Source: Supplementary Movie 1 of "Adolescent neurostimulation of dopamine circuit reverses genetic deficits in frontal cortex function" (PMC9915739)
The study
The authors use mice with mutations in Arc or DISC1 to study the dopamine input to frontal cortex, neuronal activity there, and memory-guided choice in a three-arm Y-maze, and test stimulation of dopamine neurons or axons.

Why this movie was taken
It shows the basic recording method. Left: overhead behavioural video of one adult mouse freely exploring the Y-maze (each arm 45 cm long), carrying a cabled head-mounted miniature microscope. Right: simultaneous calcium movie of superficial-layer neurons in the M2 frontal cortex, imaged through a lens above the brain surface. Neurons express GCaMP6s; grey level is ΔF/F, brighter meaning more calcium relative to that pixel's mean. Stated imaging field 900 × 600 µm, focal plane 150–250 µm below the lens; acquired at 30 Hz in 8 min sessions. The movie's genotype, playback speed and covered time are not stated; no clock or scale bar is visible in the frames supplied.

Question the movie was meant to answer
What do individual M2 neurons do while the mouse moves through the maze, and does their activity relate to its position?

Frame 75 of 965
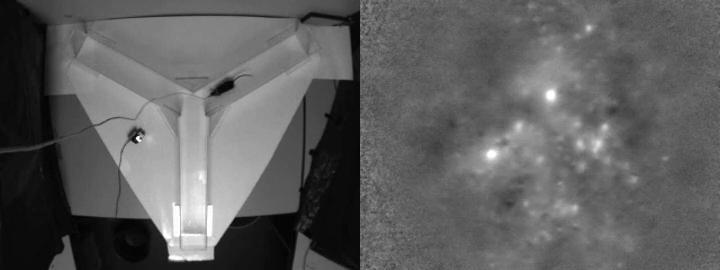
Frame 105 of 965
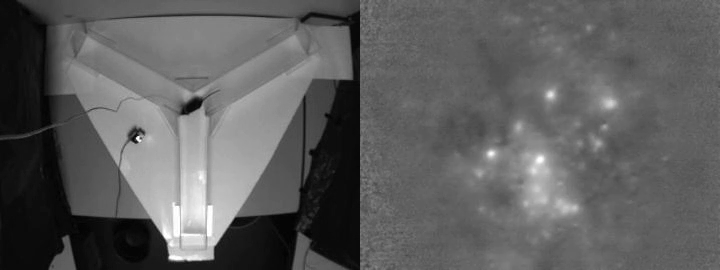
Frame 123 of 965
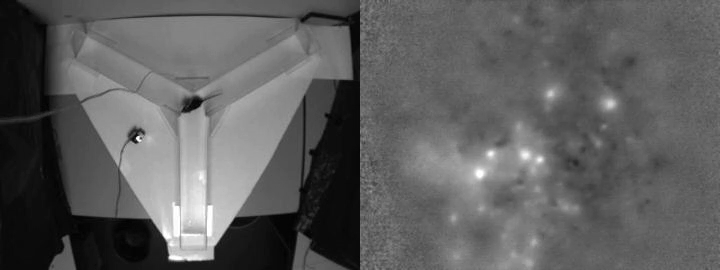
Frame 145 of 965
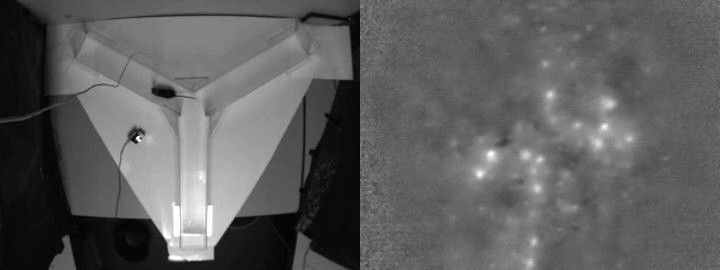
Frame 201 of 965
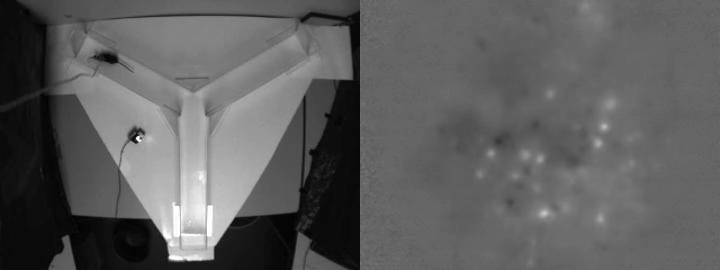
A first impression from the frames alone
Two neurons appear to fire in the same order on both departures from arm A. Frames: at 75 and 83 one of these neurons is saturated while the other is not visible; the second is faint at 105 and intense by 111. At matching positions, the first lights up by 854 with the second still hidden in haze, and the second is the brightest of the group at 871. Both episodes belong to leaving arm A through the junction. On the crossing from arm B back to arm A (524), only a faint signal appears near the first and none is evident at the second. Inference: this could be a short stereotyped sequence tied to leaving arm A or to entering an arm not yet visited in the movie. The notes describe both episodes but do not match the cells. Two neurons and two events can share an order by chance, and the behavioural phase differs (inner arm and junction, then turn and arm entry).

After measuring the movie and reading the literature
Two brain cells repeat their order; meaning open
On both occasions the mouse left one arm of the maze, the same two frontal-cortex neurons switched on in the same order, but the delay and place differed, and two occasions are too few to tell a real sequence from a coin-toss match.

The test that would decide this cannot be run: the movie has two departures from arm A and no companion movie. The observation itself is right. The early and late spots are the same two sources, within half a pixel at onset. The first cell reaches half rise at frames 63 and 851, the second at 107 and 863, and the second's late rise is a true local step. Order therefore agrees in 2 of 2 departures.

Timing does not. The lag is 44 frames, then 12. When the first cell starts, the mouse is 56 px from the junction on one run and 12-14 px on the other; the second cell starts at 13 and 8 px. The mouse then enters a different arm each time. On the crossing back the first cell makes a small step and the second none, though that crossing passes 21 px from the junction centre. Starting to run does not explain the first cell: it has an onset at 3 of 11 run starts.

Is the pair part of a wider sequence? Both departures are bursts, with 95 of 177 detected onsets. Taking frames 45-165 against 825-925, 85 of 175 pairs of recurring sources keep order, as shuffles do (p=0.58). But opening the first window at frame 1, when the mouse is already moving in the arm, gives 191 of 289 (p about 0.02), even without these two cells. This speaks against pure chance. It weakens to p=0.09-0.14 under other reasonable choices and vanishes with windows 30-165 and 800-925, and these values are uncorrected. The test would find an order planted in 8 of 21 cells only 42% of the time and a planted pair almost never. One bright cell does swap places with the second cell; another that I first took as a swap does not, if its earlier event is counted.

So the same order twice, in a pair picked after looking, is what a coin toss gives half the time. I put separate firing during two busy runs at about 0.75 and a real sequence at about 0.15. Cause and tuning are untested. The paper reports M2 cells peaking near the centre and choice-selective cells, from averages that do not test order. Sequences along a path are known in mouse M2 and rat prefrontal cortex. The full eight-minute session would settle it.

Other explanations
(1) Real sequence for leaving arm A, alone or within a wider loose order: about 0.15. For: 2 of 2 order; N2 silent otherwise; the frame-1 window result (p about 0.02); three controls with the long stay at arm-B end show no excess order (72 of 161, 55 of 141, 65 of 144), though one variant gave 99 of 161 (p=0.11). Against: lag changes by a factor of 3.7; result depends on the window; neighbouring pairs within 30 px keep order in 4 of 15. (2) Position or heading at the junction, within the best account: N2 begins near the junction in 2 of 2 stays under 20 px; on the crossing, closest approach 21 px, it stays silent (31 window data; heading seen). N1's place does not agree. (3) N1 responds to starting to run: N1 has an onset at 3 of 11 run starts (59, 849, 891), large in 2; N2 at 1 of 11. So run start alone does not explain N1. (4) Artefact, about 0.02: haze, image shift or different cells are contradicted by centroids and steep local onsets. The constant frame mean and the edge texture that grows with activity (pattern correlation 0.51-0.76 between active frames, -0.34 with 711) suggest per-frame mean subtraction, which does not create local onsets but could add small synchronous steps to the population test. The remaining 0.08 is unassigned.

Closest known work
Opened: PMC10682454, mouse M2 two-photon imaging with continuous sequences of place-cell-like activity along a belt; same area, but head-fixed and many laps. Opened: PMC7993991, rat prefrontal and hippocampal cells in choice-specific sequences lasting seconds along a W-maze; same idea with many trials and electrodes. Opened: PMC9915739, same preparation, cells peaking near the junction, no order test. Not opened, abstracts only: PMC6300355, parietal sequences explained by position and heading; PMC13540613, reproducible mPFC ensemble timing. What would be left as new: only that this one superficial M2 pair keeps its order in 2 of 2 free exits with a variable lag.

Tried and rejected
Different cells or shift; haze clearing; duplicated or spliced frames: none found. A first detector without a decay criterion also gave no order (46 of 108 pairs v 54.0; 9 of 20 v 10.1). Run-start explanation of N1: 3 of 11. My earlier statement that the population test was decisive is withdrawn: it changes with the window and has low power. An earlier counterexample is also withdrawn: cell (125,244), counted as firing after N2 in departure one, had already fired at frame 13, so with a longer window it comes before N1 both times. Cell (143,238) stays a counterexample against N2 in every setting (67 before N2 at 107; 875 or 901 after 863). Lag in seconds not given: playback speed unstated.

